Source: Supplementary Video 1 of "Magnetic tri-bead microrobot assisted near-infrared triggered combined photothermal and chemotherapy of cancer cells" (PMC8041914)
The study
The authors join three magnetic microbeads (each about 4 µm) into a microrobot about 10 µm long, attach the drug doxorubicin through a light- and heat-responsive azo linker, and test it on cultured human H1299 lung cancer cells.

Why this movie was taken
The text cites Video S1 as a short demonstration of a tri-bead microrobot driven by magnetic coils under feedback control. A second video (S2) shows a microrobot in a chamber holding H1299 cells. File order points to S1, but it is unsure whether this file also includes, or is, the chamber footage. The movie opens with a title card, followed by greyscale microscope footage in one panel. No fluorescent marker is described. The late footage is labelled "2× speed"; no clock or scale bar is visible in the two frames seen. The paper does not identify the round objects in the frame.

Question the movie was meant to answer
How does a tri-bead microrobot move, in path and orientation, under the applied magnetic field?

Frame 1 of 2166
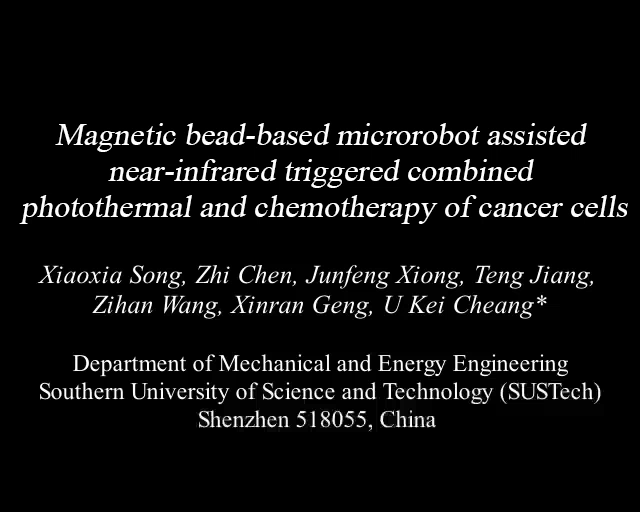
The system pairs a drug carrier with its intended target, human H1299 lung cancer cells. The carrier is three magnetic beads of about 4 µm joined into a body about 10 µm long, roughly the size of a rounded mammalian cell. Doxorubicin is attached through an azo linker that responds to light and heat, so near-infrared heating should release it beside the cells. In cells generally, doxorubicin enters the nucleus, intercalates into DNA and traps topoisomerase II on broken strands, while local heating damages proteins and membranes; the title's "combined photothermal and chemotherapy" refers to this pairing.

Delivery depends first on transport. At this size viscosity overwhelms inertia, so a microrobot should stop almost as soon as its drive stops. In related work, a rigid, bent three-bead body swims under a rotating field even though it is achiral, with two planes of mirror symmetry, because its shape couples spin to translation (PMC5691125); turning the field's rotation axis should steer it. The movie is set to test path and orientation under coil control, rather than drug release or cell killing.

The state of the system is still unknown: this frame is only a title card, showing no microrobot or cells. Whether H1299 cells are present at all must be judged from the footage.

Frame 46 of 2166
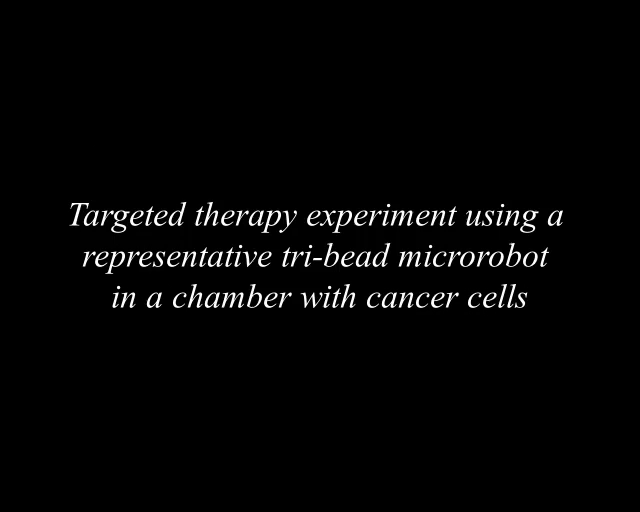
The cancer cells are now part of the stated experiment: this second title card announces a "targeted therapy experiment" with one representative tri-bead microrobot "in a chamber with cancer cells." That corrects my earlier expectation of a pure steering test, since this file is probably, at least in part, the chamber footage. By the study's design the cells should be H1299, although the card does not name the line.

Targeting here would be physical. As described, the carrier has no receptor-seeking ligand, so the magnetic drive, rather than any molecular recognition by the cells, would have to bring it to them. Closeness matters because heat and freed doxorubicin both thin out quickly with distance from so small a source, so cells touching the beads should receive the most.

No cell or microrobot has appeared yet, so approach, contact, drug release and killing all remain untested.

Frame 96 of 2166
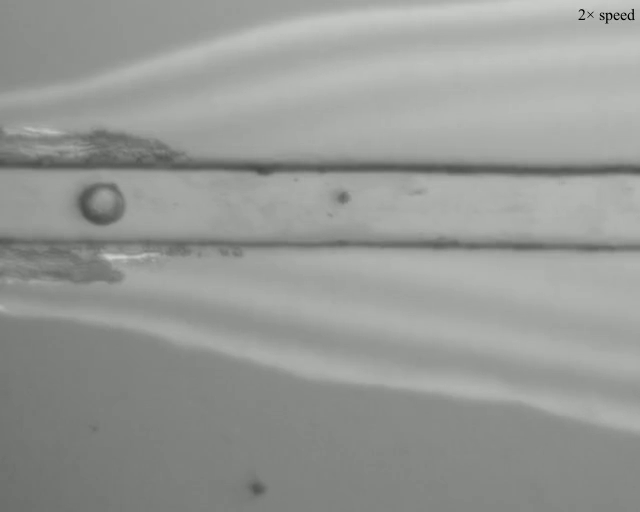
The transport stage has come into view: a narrow, straight-walled channel that would guide a carrier toward its target, with no cell response to judge yet. Two objects sit in it, a large, smooth sphere and, farther along, a small dark particle that is probably the microrobot, although three separate beads cannot be resolved.

The sphere's identity matters. If the dark particle is about 10 µm at its longest, the sphere is roughly 25–30 µm across, large for a single rounded H1299 cell, which I would expect nearer 15–20 µm. Its thick, even rim and clear centre come from strong refraction, so a bubble, droplet or large bead is at least as likely as a cell. H1299 cells normally attach and flatten, and no spread cells are evident here.

As this is the first live view, neither motion nor steering can be judged. Directed travel by the small particle while the sphere stays put would point to magnetic drive rather than shared flow.

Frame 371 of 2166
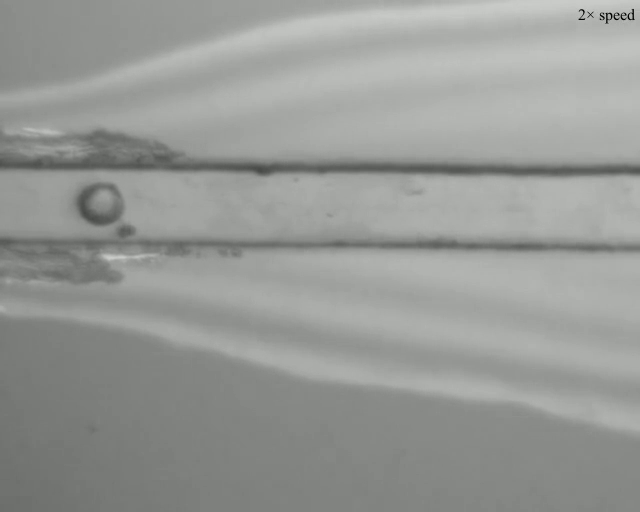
The probable microrobot is actively transported to the sphere, which supports magnetic drive. It covers roughly a dozen body lengths at a fairly steady pace, then slows abruptly as it meets the sphere's edge and creeps around it into the gap beside the channel wall. Its outline alternates between compact and elongated, as a rotating bead chain would, though the beads and spin are not resolved.

A second dark particle outside the channel travels the same way at nearly the same speed until it leaves view. This argues against flow confined to the channel and suggests that both bodies answer one shared field. The stationary sphere is a weaker control than I implied earlier, because it may simply be stuck.

The outside particle also keeps its pace while the microrobot slows. The slowdown is therefore local, probably a physical block plus extra viscous drag in the narrow gap, rather than a weaker drive. The approach makes the sphere a plausible target, but not a confirmed cell: it neither deforms nor blebs, and no drug release or damage is evident.

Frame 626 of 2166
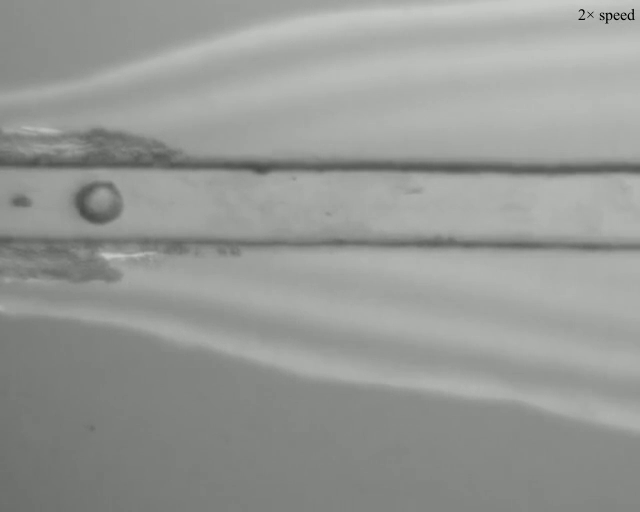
The microrobot passes the sphere rather than stopping at it, so my earlier reading of the sphere as its target now looks weaker; an obstacle on the route fits better. It nearly stalls at the sphere's edge, creeps through the gap against the wall, then speeds up once clear, leaving the wall for the channel midline.

Flow squeezed through that gap would tend to run faster, so the slow passage favours self-propulsion against wall drag or contact, though fluid very close to the wall is also slow. The turn toward the midline suggests magnetic steering, but the field command is not shown. The body is compact in the gap and elongated beyond it, probably from rotation or reorientation.

The sphere neither shifts relative to the channel nor visibly deforms, so it is probably anchored or stuck. The microrobot leaves freely, with no sign of lasting adhesion or drug action.

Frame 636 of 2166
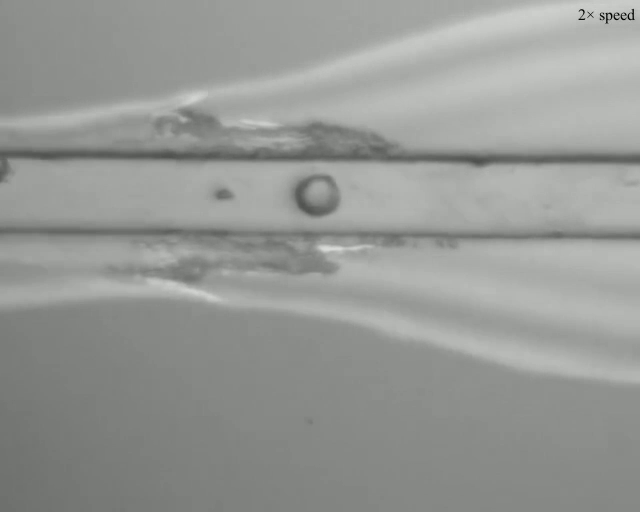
The microrobot continues away from the sphere under steady drive. The view has been moved to follow it, so most of its apparent displacement is not propulsion: the sphere, channel walls and a speck outside the channel all shift together. Against those references, the microrobot gains only about two-thirds of a body length, in small, even steps and with no sign of coasting or stalling. It stays on the channel midline, where wall drag should be lowest, which fits sustained magnetic steering, although slow flow could also carry a body there.

Its outline changes from elongated to compact and then to a tapered wedge while the sphere keeps its shape. This fits a bent bead chain turning in a rotating field, but the beads remain unresolved.

Re-centring the view reveals part of a dark, irregular mass at the channel wall ahead. It could be a cell cluster, and thus a target, or debris; no contact has occurred, and no cell response can be judged.

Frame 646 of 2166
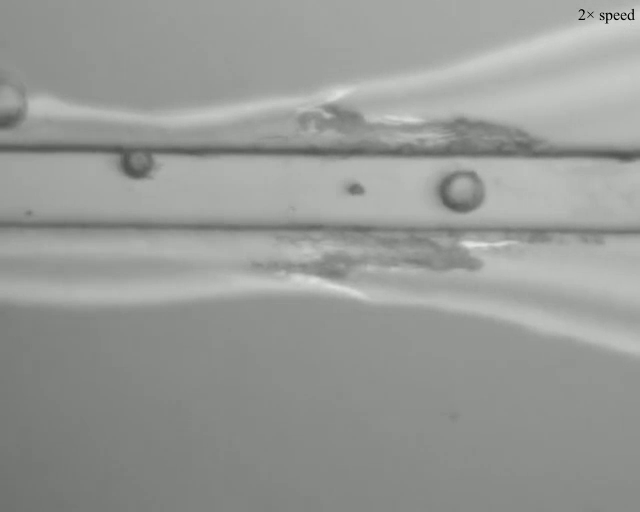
The microrobot keeps moving away from the sphere along the channel midline, toward a better candidate target. Most of the shift is the view being re-centred again; relative to the sphere, the microrobot gains about three-quarters of a body length, and its compact-to-tapered outline still fits a turning chain.

The "irregular mass" of my last note is, now fully in view, a single round body on the channel wall with a clear centre, dark rim and ragged projections. If the microrobot is 10 µm long, this body is about 18 µm across, the size expected of a rounded H1299 cell. The projections could be blebs or retraction fibres, but debris clinging to a droplet would look similar. It holds its position against the wall, so it is probably attached.

A larger, smooth-rimmed sphere outside the channel resembles the first, which makes bubbles or droplets more likely for both. The microrobot remains about 12 body lengths from the wall-bound body, so any changes there cannot yet be credited to contact.

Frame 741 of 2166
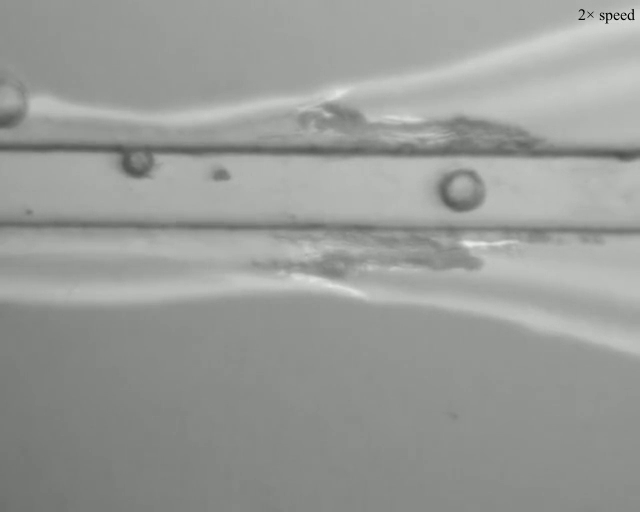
The microrobot is being carried toward the wall-bound candidate cell, now with a change of heading that fits steering. The view holds still, so all of this travel is real: about seven to eight body lengths, in fairly even steps. It first drifts off the midline toward the candidate's wall, by a little under one body length, then levels out and runs parallel to it. This course leads to the candidate's channel-facing flank.

A two-stage path fits feedback coils that correct heading and then hold it. Slow flow along a straight channel should not readily carry a body sideways, although wall interactions of a spinning chain could contribute. Its outline still alternates between compact and elongated, consistent with rotation, but the turning rate cannot be read.

The candidate keeps its rim, projections and position. With three to four body lengths still separating them, it is an unperturbed baseline, and its identity as a living H1299 cell remains unproven.

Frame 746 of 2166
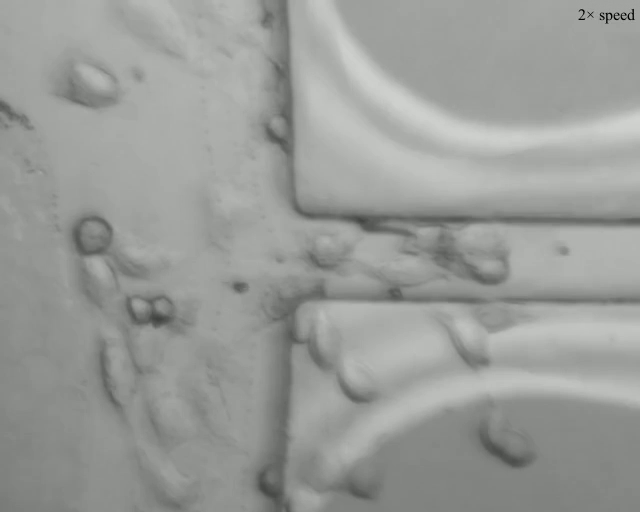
The likely cancer-cell targets are now in view: a population living in the chamber and extending into the channel mouth. The footage cuts to this new site, so no travel between the two places is shown. Many cells are flattened or spindle-shaped with tapering ends, as expected of adherent H1299 cells gripping a surface through integrins, while a few are rounded. One touching pair of round cells could be late division, but also two cells simply stuck together.

Several cells crowd the channel entrance, probably leaving only narrow gaps. The best candidate for the microrobot is the dark, compact particle in the open chamber, between that entrance and the touching pair. A smaller, paler particle lies in the clear channel about three body lengths from the cluster and could be another magnetic body or debris, so motion must decide.

My earlier choice of the wall-bound body as the target now looks wrong, since this population fits far better. These cells provide the baseline before contact; no drug or heat response can be judged yet.

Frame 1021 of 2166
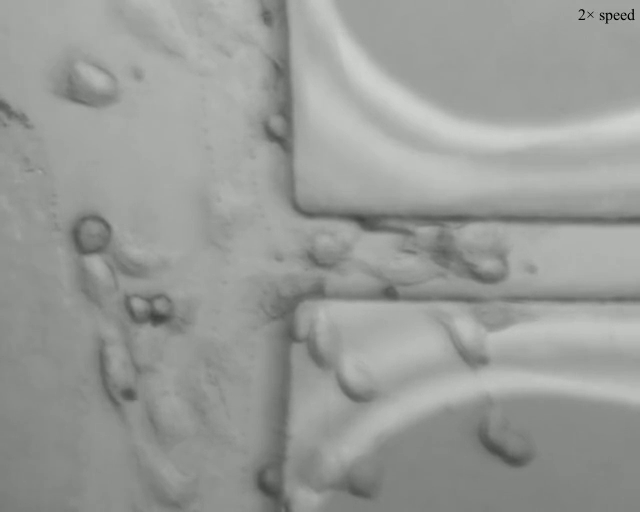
The microrobot is being steered among the cells and has reached the near end of a spindle-shaped one. It begins with a short out-and-back excursion, and the smaller, paler particle in the channel copies it closely, both along and across the channel. Flow along a channel should not readily carry a particle sideways and back, so the two probably answer one shared field, and the paler particle is probably magnetic too. That particle then reaches the clustered cells, backs off slightly and almost stops, perhaps caught, while the microrobot goes on.

Over nine to ten body lengths, the microrobot next heads for the touching pair of round cells and nearly stalls one to two lengths short. It creeps sideways, then rounds the pair and speeds up toward the spindle cell. The pause is probably a heading correction, although drag from the surface or cell edges could contribute. It crosses flattened cells without being caught, so it probably rides above them.

The microrobot now lies at the spindle cell's end in projection, but contact is unproven. That cell shows no clear retraction or blebbing, and the pair neither separates nor advances visibly through division, so this is delivery without a demonstrated drug or heat response.

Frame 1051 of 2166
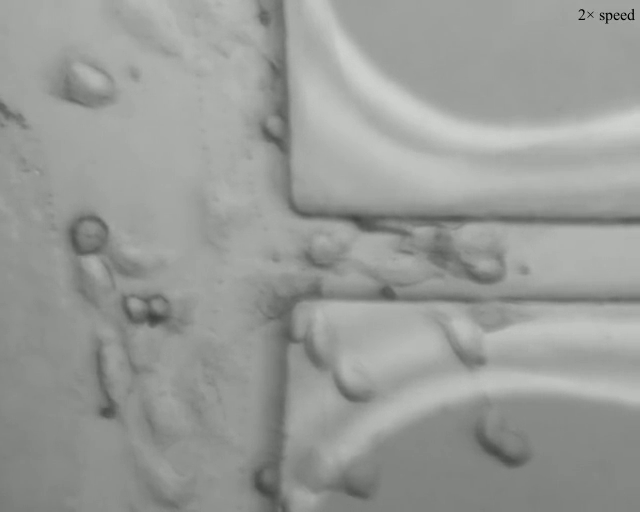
The microrobot crosses the spindle cell's tapered end to its opposite flank, and the cell does not give way. Overlap is clear, but physical pressing is not. It covers about one body length at its usual free speed, then slows to roughly a quarter of that just past the tip. Passing over the cell without delay suggests that it rides above it. The later slowdown could be drag or light contact at the tip, but also a weaker or redirected drive; its outline keeps changing, so the chain is probably still turning.

The end of the cell may look straighter, as though swung along with the microrobot, but this is more simply the dark body covering and merging with the tip's outline. The exposed edge above it keeps its curve to within about half a micrometre, and neighbouring cells stay put. A weakly anchored tip could still flex a little underneath, where it cannot be seen.

No blebbing or clear rounding is visible, as expected over so short a time: doxorubicin-induced death generally takes hours. Heating or release remains unshown.

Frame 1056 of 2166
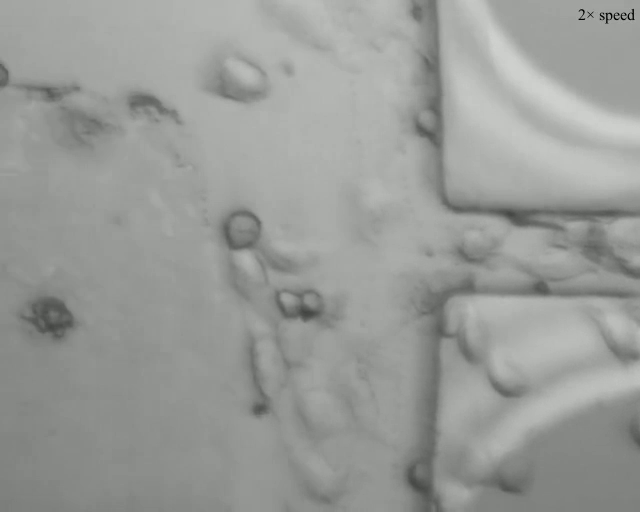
The microrobot keeps creeping at the tip of the spindle-shaped cell rather than being held fast there. The view is being re-centred, so nearly all the apparent travel is shared; measured against the touching pair and the round cell, it gains only about a tenth of a body length, at the same slow pace as just before. Its outline still changes slightly, so it is probably turning. Weak drive, surface friction or light contact would all give such a slow advance.

The exposed edge of the spindle cell keeps the curve it had before the microrobot arrived, and it neither recoils nor rounds up. This weakens the idea that the cell was bent at all.

The move reveals a sparsely populated area containing a dark, ragged clump about 13 body lengths from the microrobot and 25–30 µm across. It could be a dying cell with blebs and fragments, a small cell aggregate, or debris. It is already ragged at first sight and far from the microrobot, so its state cannot be credited to contact with it here.

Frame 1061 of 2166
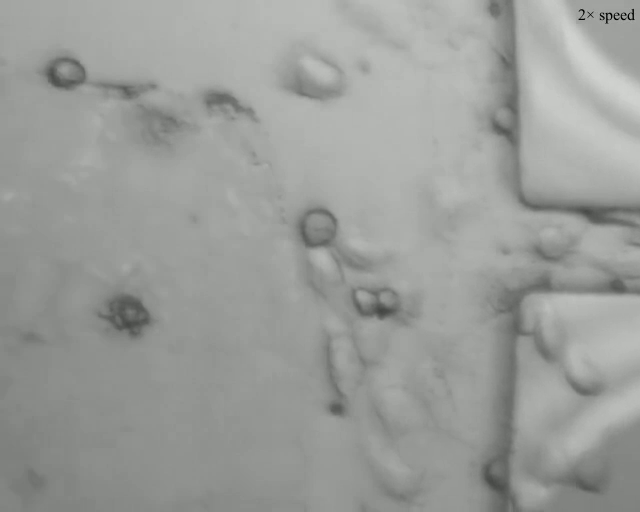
The microrobot goes on inching past the tip of the spindle-shaped cell. The view is still being re-centred, but against the touching pair and the round cell it gains another tenth or so of a body length, so it is slow rather than trapped. Its outline goes from slightly drawn-out to compact, so it may still be turning. As it clears the cell, the tip begins to reappear close to where it lay before contact, which fits an outline that was covered, not a cell that was pushed. The spindle cell neither recoils nor rounds up, and the distant ragged clump keeps its shape, so no drug or heat response is visible.

The move brings fully into view a rounded body, apparently joined to a thin, uneven strand about four microrobot lengths long. If it is a cell, the strand could be a retraction fibre, a membrane tether left on the surface as a spread cell rounds up, but attached debris is equally plausible. It lies far from the microrobot, so its rounding cannot be credited to this contact.

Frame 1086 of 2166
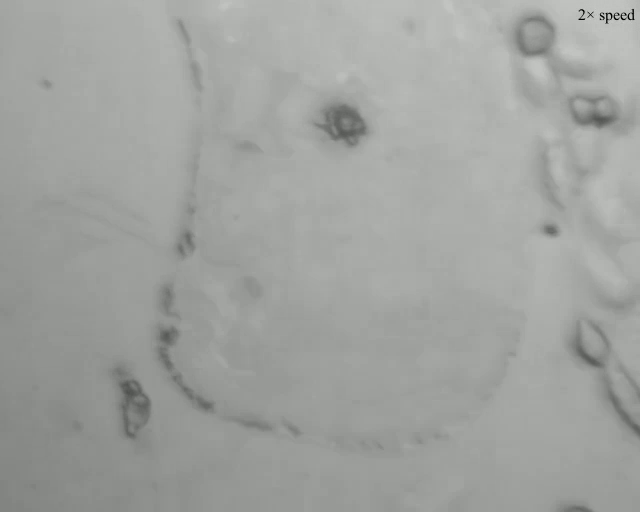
The microrobot moves clear of the spindle-shaped cell's tip at much the same slow pace as before, so any contact was not lasting adhesion. Measured against neighbouring cells, it gains about three-quarters of a body length and opens a gap. There is no jump or burst of speed, as a snapping tether would give; continued weak drive fits better, though weak flow could contribute. The uncovered tip lies where it was before the microrobot arrived, with the same curve, so the earlier apparent bend was probably only overlap, with no lasting deformation. No blebbing or rounding is visible.

The view, following the microrobot, uncovers a curved, broken line of debris around a nearly cell-free patch, with adherent cells bordering its near side. It may mark the edge of a coating, dried film or former bubble that cells could not colonise. Because the strand I called a possible retraction fibre lies along the same margin, debris now looks likelier. A newly visible pair of tapered, touching cells lies ahead as a possible target, still untouched.

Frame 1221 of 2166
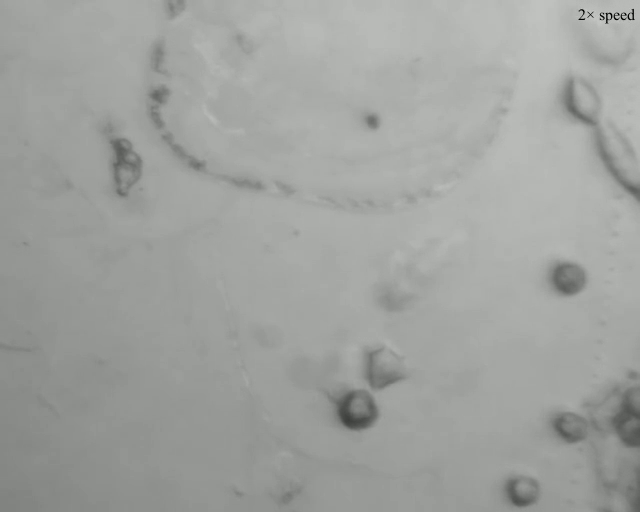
The microrobot leaves the spindle cell and crosses open, nearly cell-free surface, where nothing holds it. Measured against the stationary cells, it travels about 12 body lengths. It starts slowly, speeds up, then slows slightly as its path bends toward newly visible cells beyond the debris margin. A curved course past motionless cells fits feedback steering better than simple drift, although local flow cannot be excluded. It enters the patch where the margin is faint, without stalling, so no effective barrier is evident there.

The tapered pair I named as a possible target is bypassed. A round cell beside an angular one, still about 14 body lengths off, now seems likelier. The angular body could be a cell pulled taut between adhesions at its corners, or a crystal. Rounded neighbours could be dividing, poorly attached or dying, but the microrobot has not been seen to touch them. One round cell darkens while nearby contrast also changes, so focus is the likelier cause, not drug action.

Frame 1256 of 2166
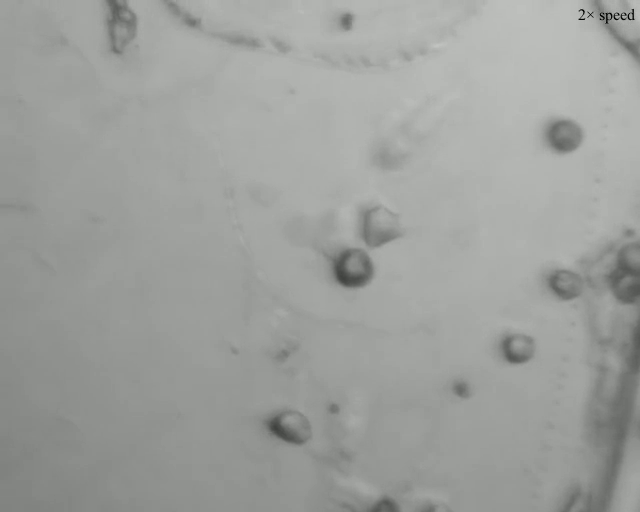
The microrobot keeps travelling inside the nearly cell-free patch. Most of its displacement comes from the view being moved ahead of it, which briefly put it out of sight. Measured against the round and angular pair, it gains only about two body lengths, with about one of them sideways, and is still short of the debris margin. Its heading now points to one side of that pair, which weakens my choice of the pair as the next target; the direction could still be corrected.

Two dark specks beyond the pair, one about the microrobot's size, stay fixed relative to the cells. This favours magnetic propulsion over a uniform current, unless the specks are stuck.

The cells ahead form a mixed population: round ones, a teardrop-shaped one, and, at the far edge, one with thin radiating processes that are probably protrusions or retraction fibres. These shapes exist before any visible contact, so they are baseline variation. No cell visibly rounds up or blebs over this interval.

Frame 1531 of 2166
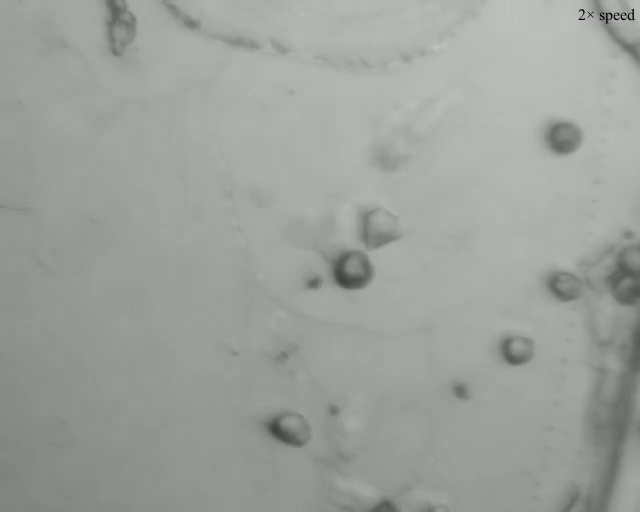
The microrobot is steered to the flank of the round cell beside the angular body, so that pair again looks like the destination and my last note was too quick to doubt it. It crosses the debris margin without being stopped, slows just beyond it, then weaves toward the pair, away, and around its side before turning sharply inward. This route covers about 17 body lengths and leaves less than one between microrobot and cell. Such reversals fit feedback correcting the heading, perhaps to skirt the blurred material beside the pair, whereas a steady current should not produce them; nearby specks stay fixed.

The round cell keeps its smooth rim and the thin strand on its flank, which may be a retraction fibre. No bleb, shift or shape change appears, as expected if the carrier alone is harmless over so short a time. The angular body's straight edges also persist. Contact, heating and drug release remain unshown.

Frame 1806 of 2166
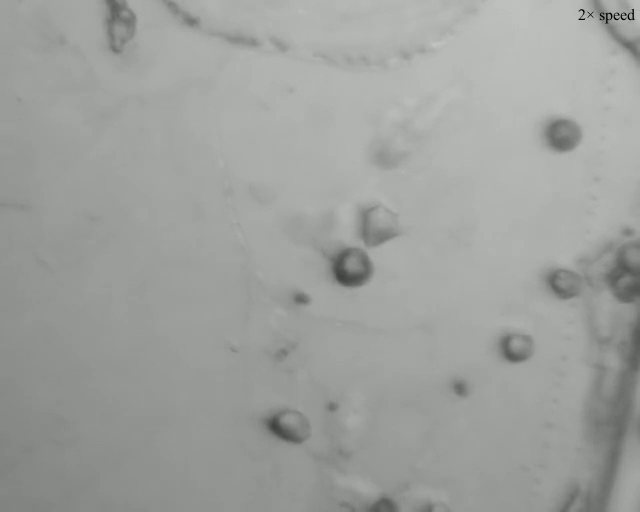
The microrobot skims the round cell and moves on, so my last note was wrong to make the pair its destination; the cell now looks more like a landmark on a looping course. Early in this interval the gap closes to about a third of a body length or less as it rounds the cell's rim, the closest approach to this cell so far. It speeds up through the turn instead of catching. The cell does not shift measurably against its angular neighbour, so if they touch, the force is too weak to move an anchored cell.

The microrobot then slants toward another round cell but turns aside, makes a sharp hairpin over open surface, and comes back to about three body lengths from that second cell. There it slows, turns, and runs back almost along its outward line, fast at first, then slower near the first cell, ending less than two body lengths from it. The whole route is about 20 body lengths.

Nearby specks and cells keep their relative positions, so a steady current cannot explain the reversals. Reorienting a rotating field probably redirects the chain. Its outline keeps switching between compact and elongated, once looking bent, as a turning tri-bead chain might. No cell visibly blebs, rounds up or detaches: this is control of path beside cells, not demonstrated therapy.

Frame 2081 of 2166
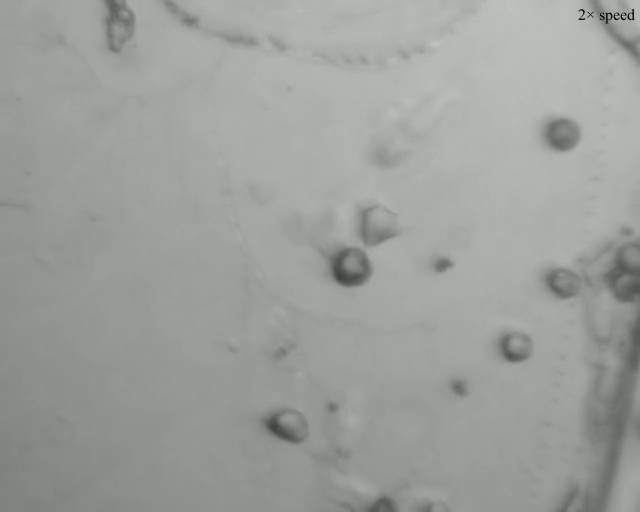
The microrobot is driven around the round cell and its angular neighbour, which strengthens my last reading of the pair as a landmark on a planned course rather than a destination. It passes the pair's near flank, crosses between the angular body and the blurred material beyond, then turns back along the far side. This covers roughly two-thirds of a circuit and 18 body lengths, and is nearly twice as fast past the angular body as on the first leg.

Only a vortex could carry a passive particle this way, and nearby specks stay put, though they may be stuck. Continuous reorientation of the magnetic drive fits better. The speed change could reflect the field setting or the chain's height above the surface, where drag varies.

The microrobot comes within about half a body length of the angular body, yet its edges and the round cell's rim and strand persist. Neither is dragged along, so both are probably anchored. The microrobot ends three to four body lengths from the round cell, with therapy still undemonstrated.

